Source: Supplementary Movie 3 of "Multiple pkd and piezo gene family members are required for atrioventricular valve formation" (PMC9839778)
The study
The authors use zebrafish embryos and larvae, wild-type and mutant, to test whether genes for candidate force-sensing membrane channels (pkd and piezo families) have a role in forming the atrioventricular (AV) valve, between the two heart chambers.

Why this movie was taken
It belongs to a wild-type series filmed at different ages (54, 78 and 102 hours post-fertilization, hpf) to describe blood movement across the AV canal. This is a living wild-type larva at 102 hpf. Brightfield, no fluorescent marker; 4.13 ms per frame, three cardiac cycles, printed clock 0 to 1346.38 ms. Scale bar 50 µm. The paper's hearts are shown in ventral view, anterior up, ventricle on the left and atrium on the right; this is not labelled in the frames. The strip above the image is the authors' scoring of AV flow over time: green anterograde (atrium to ventricle), red retrograde (ventricle to atrium), blue null (no flow between the chambers). A thick black line on the strip marks the current time; thin black lines separate the cycles.

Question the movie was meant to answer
How does blood move between the atrium and ventricle during each heartbeat at this age?

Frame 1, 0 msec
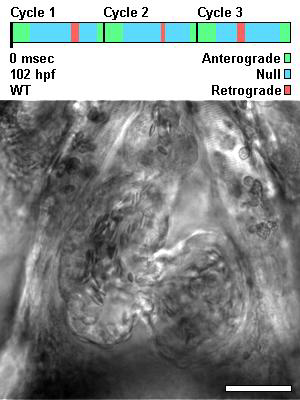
This is the two-chambered heart of a living zebrafish larva. The thin-walled atrium collects venous blood and squeezes it through the AV canal into the muscular ventricle, which ejects it anteriorly into the outflow tract. Each chamber is myocardium lined by endocardium. In zebrafish generally, AV canal endocardial cells sense flow and remodel into valve leaflets over these days, and the candidate Pkd and Piezo channels could help convert flow forces into that response. This wild-type series sets the baseline: when blood crosses the canal forward, backward or not at all. Three cycles in about 1,346 ms means roughly 450 ms per beat, or about 134 beats per minute.

The heart is now in its filling phase, when atrial pressure should exceed ventricular pressure and the canal should be open; the authors score anterograde flow here, although one still cannot show direction. The ventricle already holds many elliptical, nucleated erythrocytes, which serve as natural flow tracers, and one lies near the canal's ventricular mouth. The atrium is still broad and rounded, so it probably has much of its volume left to deliver. Thick, refractile tissue flanks the narrow canal on both sides, probably the developing leaflets, but their free edges cannot be traced with confidence.

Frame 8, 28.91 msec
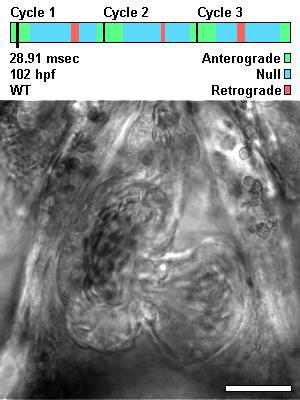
The atrium is now contracting and driving blood through an open AV canal into a relaxed ventricle. Its anterior wall sinks several micrometres, the dense mass of erythrocytes in its posterior part thins, and the remaining cells smear into streaks converging on the canal. Meanwhile erythrocytes pack the ventricular lumen much more densely. Loss on one side and gain on the other supports the anterograde scoring, which a single frame could not.

The canal opens into a clearer passage as the tissue flanking it moves apart, presumably pushed by the atrial pressure. The lone erythrocyte at the ventricular mouth only drifts slowly anteriorly before it is lost, so it probably lies in slower blood beside the main stream.

In zebrafish generally, slow conduction through the AV canal delays ventricular excitation, which would keep the ventricle compliant while it fills. The accelerating stream should also raise shear on the canal endocardium, the kind of force Pkd or Piezo channels might sense, though neither is visible here.

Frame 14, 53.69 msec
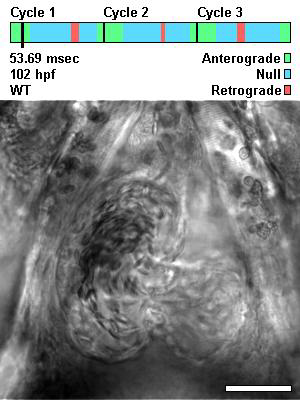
The atrium is still emptying and the ventricle visibly stretches to receive the blood, as expected of relaxed myocardium. The anterior atrial wall draws inward by nearly 10 µm and the atrium's dark erythrocyte clusters thin out, while the posterior ventricular wall bulges outward by about 7 µm. The authors still score anterograde flow.

The incoming stream passes a pale, rounded zone at the anterior side of the canal mouth. This zone has a defined edge and erythrocytes part around it, so it is probably leaflet tissue swung into the ventricle. The ventricular blood then spreads both ways: erythrocytes sweep into the previously pale posterior lobe, while others crowd anteriorly along the curved wall. Some cells then appear in the recess beside the canal's anterior lip, which suggests blood curling back behind it.

That lip now stands out as a rounded flap projecting into the ventricle, probably the anterior leaflet; the posterior lip remains a compact knob. Its canal face would meet fast, mostly one-way shear and its ventricular face slower recirculation, so the endocardium on the two sides probably senses different forces.

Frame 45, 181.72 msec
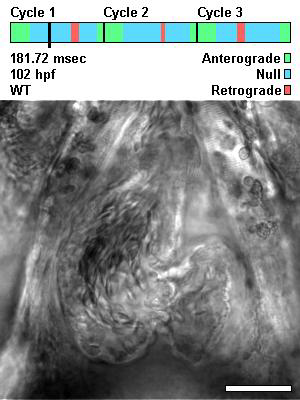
The heart has passed from filling into ventricular systole: the ventricle is ejecting through the outflow tract while the AV canal holds against its pressure. Atrial contraction finishes first, leaving a small chamber with a thicker-looking wall. By about 74 to 95 ms the ventricular erythrocytes are sharply outlined, so blood has slowed, and the scored anterograde flow ends. The posterior ventricular wall is most distended at about 132 ms and then draws in; the cells line up toward the outflow tract, and streaks of erythrocytes appear in the vessels anterior to the heart.

Erythrocytes crowd the ventricular face of the pale, rounded canal tissue and the recess behind its anterior lip, but none visibly crosses, matching the null score. The pale tissue keeps its defined edge, as expected of a leaflet. Rising ventricular pressure probably presses the leaflets together, replacing shear with compression and stretch.

The atrium's anterior wall domes upward from about 90 ms, rising some 4 µm before the ventricle begins to shorten. This first doming is therefore probably atrial relaxation and refilling. The lateral atrial wall moves inward only once the ventricle shortens, perhaps because the ventricle then pulls on the canal and atrium.

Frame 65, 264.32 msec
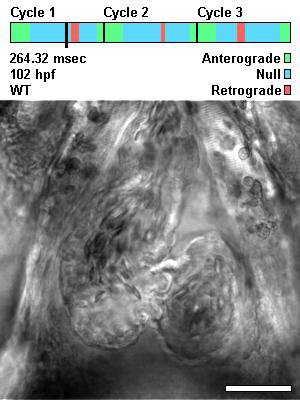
The ventricle is well into ejection, having drawn in its posterior wall by about two-thirds of its full excursion, while the atrium refills behind a closed AV canal. The ventricular myocardium squeezes its posterior lobe almost free of erythrocytes, leaving pale, textured wall. The dense erythrocyte mass shrinks steadily toward the outer curvature, and more cells appear in the outflow path anterior to the heart.

Over the same interval the atrium rounds out, and a dark erythrocyte cluster builds up in its posterior part. No cells visibly cross the canal, matching the null score, so this blood probably arrives from the veins.

The pale canal tissue now has a sharp, curved edge bulging toward the atrium, as expected of leaflets loaded by ventricular pressure. Two elongated erythrocytes come to lie along its ventricular side, near the posterior lip, with their tips pointing into the canal mouth. If the seal is imperfect, these cells are well placed to leak backward.

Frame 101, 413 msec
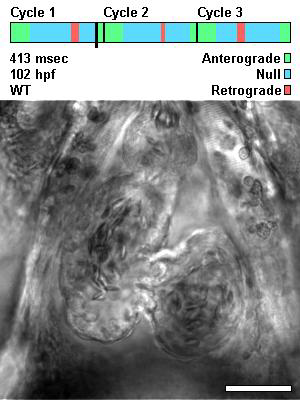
The ventricle completes its ejection and then relaxes, while the atrium finishes refilling and the valve briefly leaks. The authors score backflow at about 290 to 328 ms, when the posterior ventricular wall is still drawing in by about 3 µm and outflow is only beginning to slow, so the leak occurs late in systole, under load. The leak is visible: the spindle-shaped erythrocyte nearest the canal enters the cleft between the leaflets at about 289 ms, is squeezed into a thin line and emerges as a dark cell at the atrial mouth by about 318 ms, roughly 20 µm in 30 ms. The neighbour behind it stays almost still, so the leak is small and lets through little more than one cell in view. The immature leaflets probably do not yet meet tightly along their whole edge.

Erythrocytes anterior to the heart become nearly still by about 325 ms, and the ventricle reaches its smallest at about 343 ms. The packed ventricular blood then loosens and a few cells fan toward the posterior lobe, as expected when the myocardium relaxes. The second spindle-shaped erythrocyte slides into the canal mouth at about 335 to 350 ms, after the scored leak, and appears to lodge between the leaflets.

The atrium keeps widening and its erythrocytes spread, so venous return continues. After 363 ms the curved leaflet edge retreats several micrometres toward the ventricle, suggesting that the pressure difference is reversing and the canal is about to open.

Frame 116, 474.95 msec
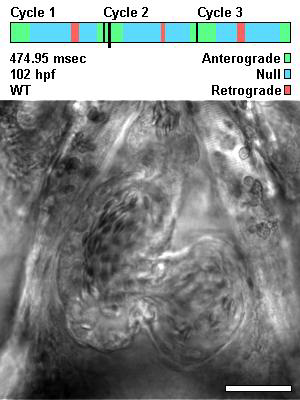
The AV canal reopens and the second filling phase begins, with ventricular relaxation and an early push from the atrium both possible drivers. As the leaflets part near 417 ms the posterior ventricular wall starts to move outward. By 434 ms long, thin erythrocyte streaks span the canal from atrium to ventricle, and the cell that had probably lodged between the leaflets is swept back into the ventricle. Of the two spindle-shaped cells, one thus went backward and the other ended up going forward.

The anterior atrial wall stays nearly still until about 455 to 463 ms, then sinks several micrometres by 475 ms as the erythrocyte mass thins. From the moment of opening, however, the posterior atrial border bulges outward, by 5 to 8 µm by 475 ms. The part of the atrium in view therefore swells while blood is leaving through the canal. Contraction that has already begun near the venous inlet, outside the focal plane, would explain this, as would strong venous inflow. Ventricular relaxation against a full atrium probably contributes, but the movie does not show which acts first.

The anterior lip's hooked tip points into the ventricle beside the stream, as expected of a leaflet pushed open. Erythrocytes pack the main ventricular cavity and its wall begins to bulge, but the posterior lobe remains mostly pale, so filling reaches it later.

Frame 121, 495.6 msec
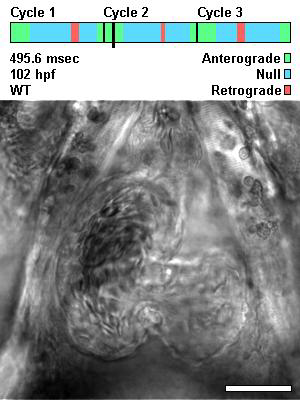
Atrial contraction is now the main visible drive for filling. The anterior atrial wall sinks by almost 10 µm, the lateral wall starts to crinkle, and the remaining erythrocytes form a fan of streaks converging on the canal, consistent with the anterograde score.

The relaxed ventricle takes up this blood, and its posterior lobe now fills. A few sharply outlined, elongated erythrocytes enter along the outer-wall side by about 487 ms, and many more follow by 496 ms as the lobe's wall bulges outward. The stream therefore probably strikes the outer wall and splits, with slower flow turning posteriorly while the main cavity darkens with packed cells.

Erythrocytes also press into the recess against the ventricular face of the anterior lip, supporting the earlier idea of blood curling back there. The posterior lip shifts a few micrometres toward the atrium, probably because the swelling ventricle and shrinking atrium carry it along, rather than because it is closing.

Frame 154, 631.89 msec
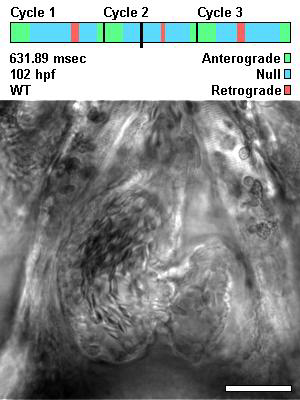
The ventricle moves from filling into ejection, and the AV canal closes before blood visibly leaves. As atrial contraction ends, ventricular erythrocytes turn from streaks into sharply outlined cells by 520 ms. The authors end anterograde flow near 541 ms, about 92 ms into this cycle and almost the same as in cycle 1. The ventricle stays full at 562 ms and is most distended near 582 ms. By 611 ms its wall draws inward and its cells line up toward the outflow tract, while blood darkens the vessels anterior to the heart.

The pale canal tissue shows a curved edge facing the atrium by 520 ms, before the flow score ends, so the leaflets probably begin swinging together as the stream slows; ventricular pressure then presses them shut. Erythrocytes gather on their ventricular side, with no visible crossing.

The atrial anterior wall rises about 4 µm before the ventricle shortens, as in cycle 1, so the atrium probably starts to relax and refill first. Its lateral wall then moves inward by about 10 µm as the ventricle shortens, which fits a later pull on the canal and atrium, although late contraction of that wall is also possible. Darkening posterior atrial blood suggests refilling has begun.

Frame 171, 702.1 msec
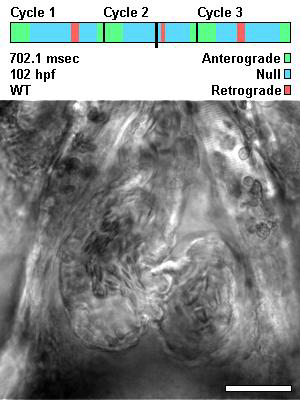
The ventricle carries its second ejection most of the way through while the atrium refills behind a loaded, closed canal. Myocardial shortening pulls the posterior ventricular wall inward by nearly 10 µm and empties the posterior lobe of its erythrocytes. The dense mass shrinks toward the outer curvature and lines up with the outflow tract, where blood remains prominent. Some sharply outlined cells linger in pockets along the outer curvature, possibly between early trabecular ridges.

The atrium rounds out, its anterior wall rising about 5 µm, and from about 657 ms individual erythrocytes appear deep in its cavity. None visibly comes through the canal, in agreement with the null score, so venous return is again the likely source.

The leaflet tissue keeps a crisp crescent bulging toward the atrium, so the seal holds under load. Spindle-shaped erythrocytes again line up on its ventricular side, close to the canal mouth, as they did before the first leak.

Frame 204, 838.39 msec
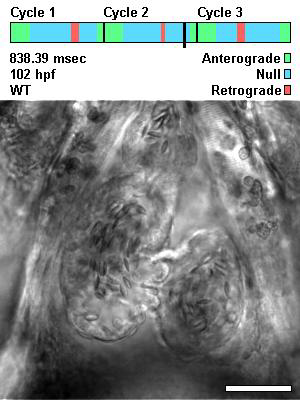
The ventricle ends its second ejection and begins to relax, while the atrium tops up before the next filling. The authors score backflow at about 722 to 741 ms, roughly half as long as in cycle 1. The posterior ventricular wall is still drawing in by almost 3 µm and outflow is still brisk, so this leak also falls under systolic load. A thin, cell-like shape lies in the cleft between the leaflets at this time, and a dark cell appears at the atrial mouth from about 739 ms. One erythrocyte has therefore probably slipped through, less clearly than in cycle 1. The curved leaflet edge stays in place and neighbouring cells hardly move, so the leak is small.

Erythrocytes anterior to the heart become sharply outlined by about 768 ms, and the ventricle is smallest near 795 ms. By 818 ms the packed ventricular cells spread apart, several fan posteriorly and one lies in the almost empty posterior lobe. Relaxing myocardium is probably redistributing residual blood before new blood enters.

The atrium widens by several micrometres as its cells spread. The canal and posterior ventricular wall shift anteriorly together by about 8 µm, so this movement is not leaflet opening. The seal still appears closed, although a thin dark line, possibly another lodged erythrocyte, lies between the leaflets.

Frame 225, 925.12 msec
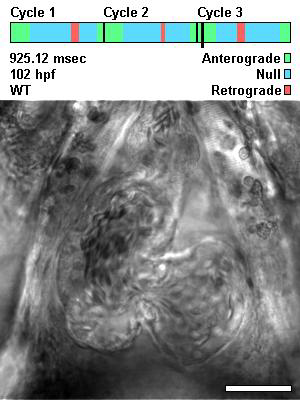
The AV canal opens for a third filling, repeating the sequence seen before: early flow first, then a stronger stream as atrial contraction becomes visible. The curved leaflet edge facing the atrium holds at 851 ms, then flattens and stretches toward the ventricle by 884 ms, as anterograde flow is scored from about 863 ms. Thin erythrocyte streaks run along the anterior lip's canal face by 896 ms and span the canal by 909 ms.

The anterior atrial wall barely moves until then, about 45 ms after scored opening, and sinks several micrometres by 925 ms as atrial blood thins into converging streaks. Yet the posterior atrial border again bulges outward from about the time of opening, by 6 to 9 µm by 920 ms, and atrial cells streak by 896 ms. Blood is thus already being pushed within the atrium, either by contraction starting near the inlet or by venous inflow. The ventricle's posterior wall starts outward at the same time, so relaxation may help, but it cannot be singled out as the trigger.

The main ventricular cavity packs with erythrocytes first. The lone cell in the posterior lobe stays almost still through 909 ms, showing that the early stream hardly stirs this pocket; by 925 ms streaks enter and its wall bulges, so its filling seems to need the stronger atrial-driven flow.

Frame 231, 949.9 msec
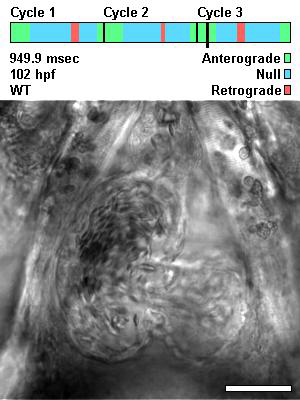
The atrium is in its strongest squeeze and the ventricle is distending to take up its blood. The anterior atrial wall sinks by roughly 10 µm and the atrial erythrocytes thin to a sparse remainder, while streaks still cross the open canal, matching the anterograde score. The posterior ventricular lobe bulges outward by several micrometres and fills with cells, supporting the idea that this pocket depends on atrial-driven flow.

Blood now visibly turns back behind both lips. An elongated erythrocyte appears in the recess behind the anterior lip by 942 ms, swings parallel to it and edges a few micrometres toward its base. Others beside the posterior lip drift toward it and then slow, staying sharply outlined while the canal stream is blurred. This is the clearest evidence yet for slow recirculation on the ventricular faces, probably exposing the endocardium there to weaker, reversed shear. Such eddies may also help nudge the leaflets together as the stream fades; scored forward flow ends in about 40 ms.

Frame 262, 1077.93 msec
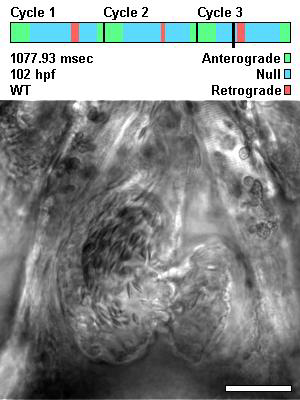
The ventricle has passed from filling into active ejection, with the AV canal shutting first. By 971 ms ventricular erythrocytes are sharply outlined, and they barely move through 991 ms, when anterograde scoring ends: atrial drive has faded and ventricular shortening is not yet visible. A curved leaflet edge facing the atrium is already there at 971 ms, as in cycle 2, suggesting that closure starts as the stream slows.

The ventricle is most distended near 1035 ms, and the myocardium then shortens: the ventricle narrows, its cells streak toward the outflow tract and anterior vessels darken. A few spindle-shaped erythrocytes near the anterior lip swing upright and drift anteriorly, drawn into outflow rather than through the canal. A small cell-like body sits at the canal's atrial mouth from about 1050 ms, apparently a straggler caught as the valve closed.

The atrial anterior wall again rises about 4 µm before the ventricle shortens, consistent with atrial relaxation, and elongated erythrocytes reappearing inside by 1057 ms point to refilling. The lateral atrial wall moves inward as the ventricle shortens, as in earlier beats, perhaps pulled by it. The ventricle still holds many cells in its posterior lobe, so much of this ejection remains.

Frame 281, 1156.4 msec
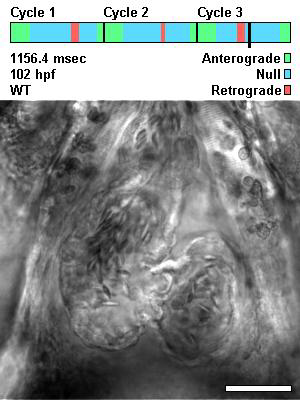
The ventricle is well into its third ejection while the atrium refills, and the scored backflow (about 1090 to 1127 ms) falls within this squeeze. The posterior ventricular wall moves inward by roughly 10 µm over the interval and by almost 6 µm during the scored leak itself, as the lobe loses most of its erythrocytes. This leak starts earlier in the cycle than the previous two, about 193 ms in, but all three occur while the ventricle is still shortening, so incomplete sealing under systolic load is the likelier cause than falling ventricular pressure.

No cell is seen entering the canal from the ventricle in this beat. The spindle-shaped erythrocytes beside the anterior lip drift anteriorly and join the outgoing mass, leaving the canal's ventricular mouth almost cell-free. The cell-like body that had been resting at the canal's atrial mouth disappears from there at about 1115 ms, and a rounded cell lies slightly deeper in the atrium by 1119 ms, probably the same one pushed back by a mostly plasma jet. Other sharply outlined atrial cells could equally have come from the veins.

The leaflet edge becomes a crisp crescent bulging toward the atrium and stays so after the scored leak, probably resealed under load. Meanwhile the atrium rounds out and darkens with erythrocytes, mainly venous return, although one cell beneath its anterior wall hardly moves, marking a slow-flow pocket.

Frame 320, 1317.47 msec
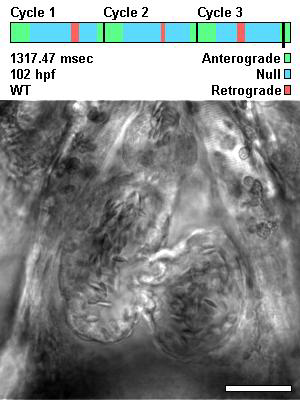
The ventricle finishes its third ejection and relaxes behind a closed AV canal, which is just opening again as the atrium completes filling. Erythrocytes anterior to the heart sharpen from about 1210 ms and soon barely move, so outflow has stalled. By 1264 ms the packed ventricular cells separate, and several fan into the nearly empty posterior lobe while the leaflet crescent is still intact. Relaxing myocardium is therefore probably drawing residual blood posteriorly before new blood enters, as in earlier beats.

The ventricle is smallest near 1243 ms, yet the canal stays closed for another 50 ms or so, so relaxation takes time to bring ventricular pressure below that of the atrium, or needs help from the atrium. The atrium widens by several micrometres and darkens with erythrocytes, most likely venous return. The crescent holds through 1289 ms, then shortens and buckles toward the ventricle by 1317 ms, leaving a paler gap beside the posterior lip, about 20 ms after scored anterograde flow begins. The anterior atrial wall has not yet sunk, a third case of early flow before its visible contraction. No erythrocyte visibly spans the canal, and the posterior-lobe cells stay almost still, so early inflow is probably slow or cell-poor.

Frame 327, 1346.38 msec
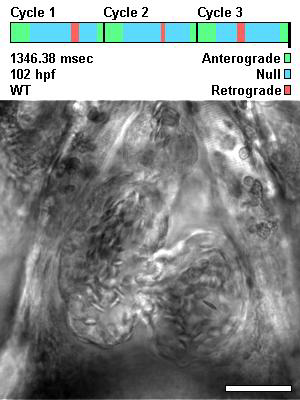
Filling has begun again through the open AV canal before the near atrial wall visibly contracts, and blood cells now follow the first, cell-poor inflow. A thin streak emerges beside the posterior lip by 1326 ms, and by 1346 ms several elongated erythrocytes lie just inside the ventricle, where the mouth had been almost empty. Atrial erythrocytes spread and thin toward the canal, matching the anterograde score.

The anterior atrial wall has barely moved about 50 ms after scored opening, so the lag seen in the earlier beats recurs. The posterior atrial border has begun to move outward by about 2 µm, as at the start of the earlier fillings, so contraction near the unseen inlet or venous inflow may already be adding to ventricular relaxation. The posterior ventricular wall bulges by only about 3 to 4 µm and the lobe's deeper cells hardly shift, while a spindle-shaped erythrocyte in the atrium stays nearly still beside the moving blood.

The recording ends before strong atrial squeeze. Across three beats, this wild-type valve passes mainly forward flow, gentle at first and then stronger, and holds through most of systole, with a brief leak during ejection whose timing varies and which lets through at most a few cells. The movie does not show which channels sense these forces.

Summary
The larval heart passes blood in one main direction by alternating chamber contractions around an immature AV valve, at about 134 beats per minute. In each beat the canal opens while the atrium is full (scored from about 415, 863 and 1295 ms), and blood begins to cross before the anterior atrial wall visibly moves. Visible atrial contraction then strengthens the stream, filling the posterior ventricular lobe last (near 496 and 950 ms). Forward flow ends at about 90, 541 and 989 ms. A curved, probably leaflet, edge already faces the atrium by 520 and 971 ms in the later beats, and the atrium starts to relax before the ventricle shortens.

The ventricle then contracts from about 132, 582 and 1035 ms, sending erythrocytes toward the outflow tract and emptying its posterior lobe while the atrium refills, probably from the veins. The leaflet tissue bulges toward the atrium under this load and leaks briefly. Outflow stalls near 325, 768 and 1210 ms, and the relaxing ventricle redistributes residual blood before the canal reopens. The recording ends early in a fourth filling, before strong atrial contraction.

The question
At 102 hpf, blood crosses mainly forward, in one filling period per beat. By the authors' strip, anterograde flow takes roughly 28–32% of each cycle, null flow 59–68% and retrograde flow 4–9%.

The movie answers clearly for forward flow: atrial loss, ventricular gain and streaks spanning the canal agree at 29–54, 434–496 and 909–950 ms. Closure is also well supported, because no cells visibly cross during most of ejection. Backflow is scored near 290–328, 722–741 and 1090–1127 ms. In the first beat an erythrocyte is seen squeezing between the leaflets to the atrial mouth (289–318 ms, about 20 µm in 30 ms); in the second a cell probably does the same near 739 ms; in the third none enters from the ventricle, so that leak may be mostly plasma. One larva at one age cannot show development or channel function.

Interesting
First, early filling precedes visible contraction of the near atrial wall. In the second and third fillings that wall lags scored opening by about 40–50 ms, and the fourth begins similarly. Ventricular relaxation may start inflow, but the posterior atrial border bulges outward by 5–9 µm from the time of opening, so contraction near the unseen inlet, or venous inflow, may already be pushing. In adult zebrafish most filling occurs during atrial systole (PMC5278526). Calcium imaging of both chambers with particle velocimetry would separate these.

Second, the scored leak starts about 290, 275 and 193 ms into successive cycles, always while the posterior ventricular wall is still drawing inward. Incomplete sealing under load is therefore more likely than leakage as the ventricle relaxes. Confidence is moderate, with three beats and one clearly followed cell. Many more beats, plasma tracers and fluorescent leaflets would help.

Third, erythrocytes move slowly behind both lips while the canal stream blurs (950 ms). Leaflet faces may therefore experience different shear, and eddies may aid early closure. The slow flow is fairly convincing, its role speculative. Three-dimensional flow mapping with endocardial calcium and klf2a reporters, before and after altering flow, could test it.

